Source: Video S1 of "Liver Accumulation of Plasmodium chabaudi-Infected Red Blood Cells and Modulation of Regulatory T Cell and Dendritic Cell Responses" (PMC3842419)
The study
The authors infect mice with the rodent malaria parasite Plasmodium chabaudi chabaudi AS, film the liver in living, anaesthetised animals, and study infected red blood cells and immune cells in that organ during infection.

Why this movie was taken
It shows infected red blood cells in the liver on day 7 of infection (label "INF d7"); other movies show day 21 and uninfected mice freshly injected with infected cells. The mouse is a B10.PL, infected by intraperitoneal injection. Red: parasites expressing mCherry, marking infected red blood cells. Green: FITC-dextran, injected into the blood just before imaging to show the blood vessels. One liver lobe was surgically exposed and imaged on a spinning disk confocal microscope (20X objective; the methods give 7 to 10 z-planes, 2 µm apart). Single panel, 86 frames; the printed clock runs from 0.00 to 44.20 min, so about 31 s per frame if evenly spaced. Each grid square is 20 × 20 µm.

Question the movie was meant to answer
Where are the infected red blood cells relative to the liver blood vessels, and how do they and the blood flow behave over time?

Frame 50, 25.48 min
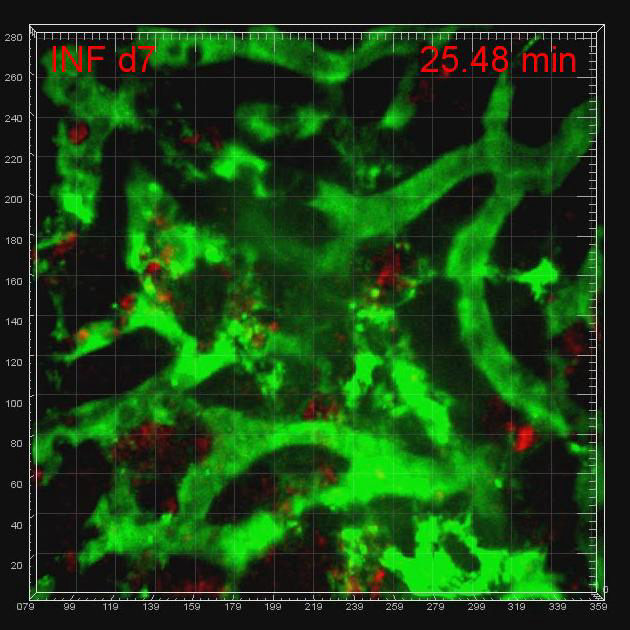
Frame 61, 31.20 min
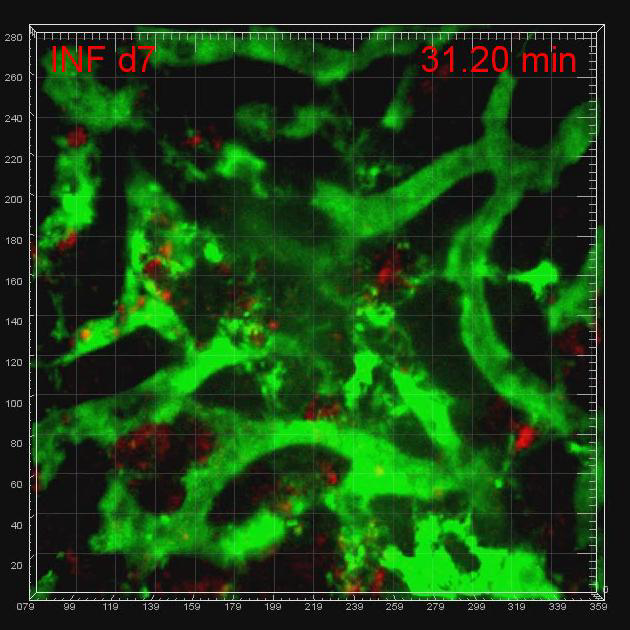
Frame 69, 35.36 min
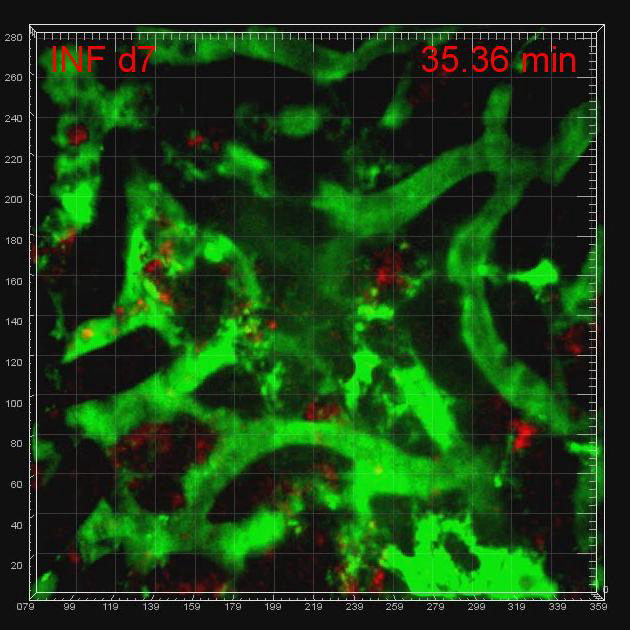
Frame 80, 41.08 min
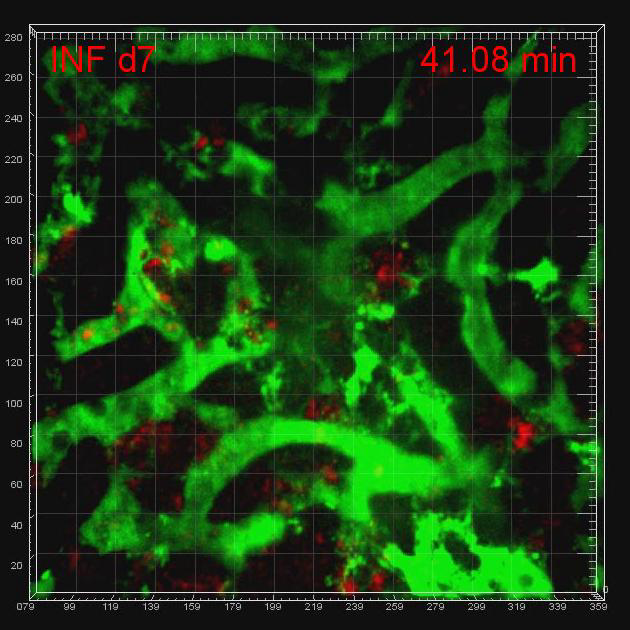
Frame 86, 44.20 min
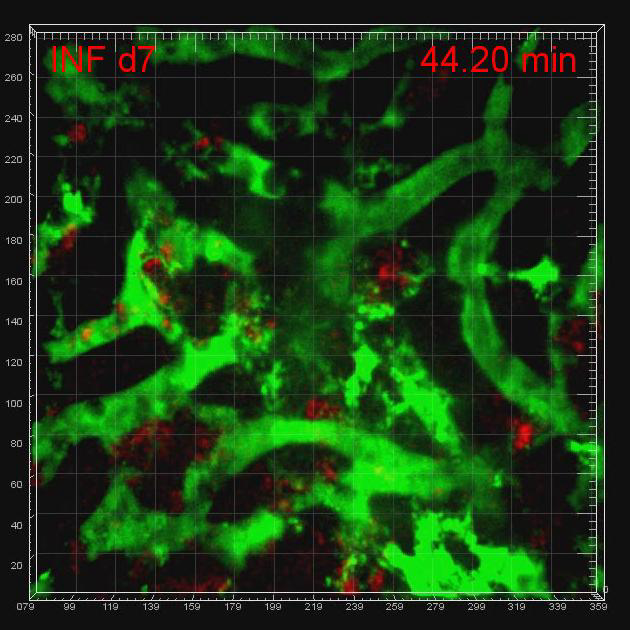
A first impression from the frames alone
A parasite-bearing body twice coincides with narrowing of the same sinusoidal link, with reopening in between. Seen: the link loses much of its plasma while an mCherry spot sits in it (about 31 to 34.8 min). It regains plasma after the spot has gone. It narrows again when another mCherry spot moves about 13 µm and stops there (39.5 to 40.6 min), and it stays narrow to 44.2 min. Two block events with a release between them at one site are stronger than a single coincidence. Established: leukocytes and stiff infected red cells can plug sinusoids. Inference: a mobile parasite-carrying cell, perhaps a phagocyte, acts as a moving valve, so infection could change perfusion through traffic of laden cells rather than through fixed deposits. Only two events at one site were seen, and a spot could instead catch because the link was already narrowing.

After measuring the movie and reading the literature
Infected body lodges in an already narrowing vessel
In a malaria-infected mouse liver, one small blood channel narrowed slowly with no parasite signal in it, and then one of two parasite-bearing bodies stopped at the narrowest point for about four and a half minutes while the blood-plasma dye there dropped further, so the claim of a body that twice shuts the channel does not hold.

First, what failed or could not be run. Flow was not measured, cells were unlabelled, and repetition in other movies is not testable because red is too rare there. Within this movie, 20 independent arrivals of red in vessels gave no plasma change beyond chance, and none of 20 gave a large local loss; the test is blunt, since it scores the first event's site only -0.05.

Of the two reported block events, one stands in part. In frames 60-68 an mCherry spot sits beside the tightest part of the link; it is gone by frame 69. Plasma width falls while it is there and returns afterwards: 7.1, 2.6, then 6.6 µm at an intermediate threshold with dye fading corrected, and 8.8, 6.2, 7.7 at a lower one. The largest sudden drops of the record begin at frames 60-62. At the lowest threshold the effect vanishes, so dim plasma still crosses and a full block is not shown.

The spot did not begin the narrowing. Between frames 1-20 and 50-59 the link went from 14.2 to 8.8 µm, or 12.5 to 5.3 at the brighter threshold, after fading correction and with no red in the neck. The first reader listed plasma falling before arrival as a refutation; it does fall first, although a further step comes with the arrival. The slow part is mostly one-sided and may be tissue shift, hepatocyte wall or unlabelled cells (untested).

The second event fails. The spot does move 13.6 µm and park, but about 9 µm upstream of the neck, and after fading correction the neck does not narrow (7.7 to 8.6 µm). The apparent late narrowing is largely dye fading.

One of my own arguments weakened on checking. I had counted 13 of 23 narrow frames without red; corrected for fading, this is 4 of 12 at the same threshold and 0 of 5 at a lower one. Complete closure without a parasite body is therefore not secure, and the deepest loss belongs to the first spot's stay.

The source paper says transitory flow interruptions can be seen in this movie, without cause or timing; its Figures 1, 3, S1 and S2 do not plot them. In malarial placenta, wall movement closes the lumen and infected cells then collect. What remains is one body lodging in one already narrowing link. Whether it was a free infected red cell or a laden leukocyte, and whether perfusion changed, is unknown.

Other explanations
(1) Parasite-laden phagocyte as a repeating valve (first reader). For: record-largest drop with spot arrival; after fading correction the narrowest frames (threshold 90-105) are all with the spot. Against: prior narrowing; second spot off the neck and no neck change; 0 of 20 arrivals with a large local loss. About 7% as stated. Carrier type untested.
(2) Unlabelled leukocytes or packed red cells cause the slow or repeated narrowing. For: dark non-red bodies in frames 4-16 and 70-76; of 213 abrupt tile losses only 3.8% had transient red in the tile (null mean 1.6%, 95% range 0-3.8%) and 8.5% in 3x3 (null 7.4%). Against: no label; tiles not independent; the 3.8% lies at the top of the null range. About 50% as contributor.
(3) Tissue shift, hepatocyte swelling or depth change. For: the lower-left edge moved in about 7 µm by frame 53 against about 2 µm at the island side; patch shifts give roughly 2.5 µm of it (a check plus arithmetic). Against: does not give the frame-60 step. About 50% as contributor.
(4) Fading of dextran. For: explains late apparent re-narrowing in frames 80-86 and much of the no-red "closure". Against: does not explain the step at 60, the recovery at 70, or the narrowing up to frame 59. About 5% for event 1, about 70% for the late narrowing.

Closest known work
Nearest, opened: PMC3561179, P. berghei placenta, intravital: host trophoblast shape change reversibly closes the blood space and interrupts flow, and infected cells accumulate in low-flow areas. Same: lumen change by host tissue, then infected cells collect. Different: organ, parasite, wall cell.
PMC3842419 (source, opened): same movie, transitory interruptions stated without cause.
PMC10526062 (opened): sickle-cell mouse liver, dextran-negative areas read as stasis. Same readout; no timed single-body arrivals.
PMC5958313 (opened): Listeria liver, myelomonocytic foci exclude dextran, border zone of absent or intermittent flow. Same idea of leukocytes shutting sinusoids; focus-scale.
PMC5415785, PMC9671901: search listings only, not opened.
Left as new: only the frame-by-frame order in one P. chabaudi liver link (narrowing, then one body lodging, then release).

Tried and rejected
Whole-frame registration: locked by the printed grid; replaced by grid-masked patch matching. Count of narrow frames without red: withdrawn as main evidence because it reverses with threshold and fading correction. Widest-path bottleneck: same order of events, limited by saturation. Movie-wide loss-to-red test: near-null. First arrival test, 40 tiles: own-tile plasma fell about 0.82 to 0.74 and 5x5 neighbourhood did not; redone with merging to 20 independent arrivals, fading correction and time-matched controls, still null. Event rates across movies (4.1, 1.8, 1.1 per 100 tiles per 10 min) not read as an infection effect: one movie each, different frame intervals and staining.

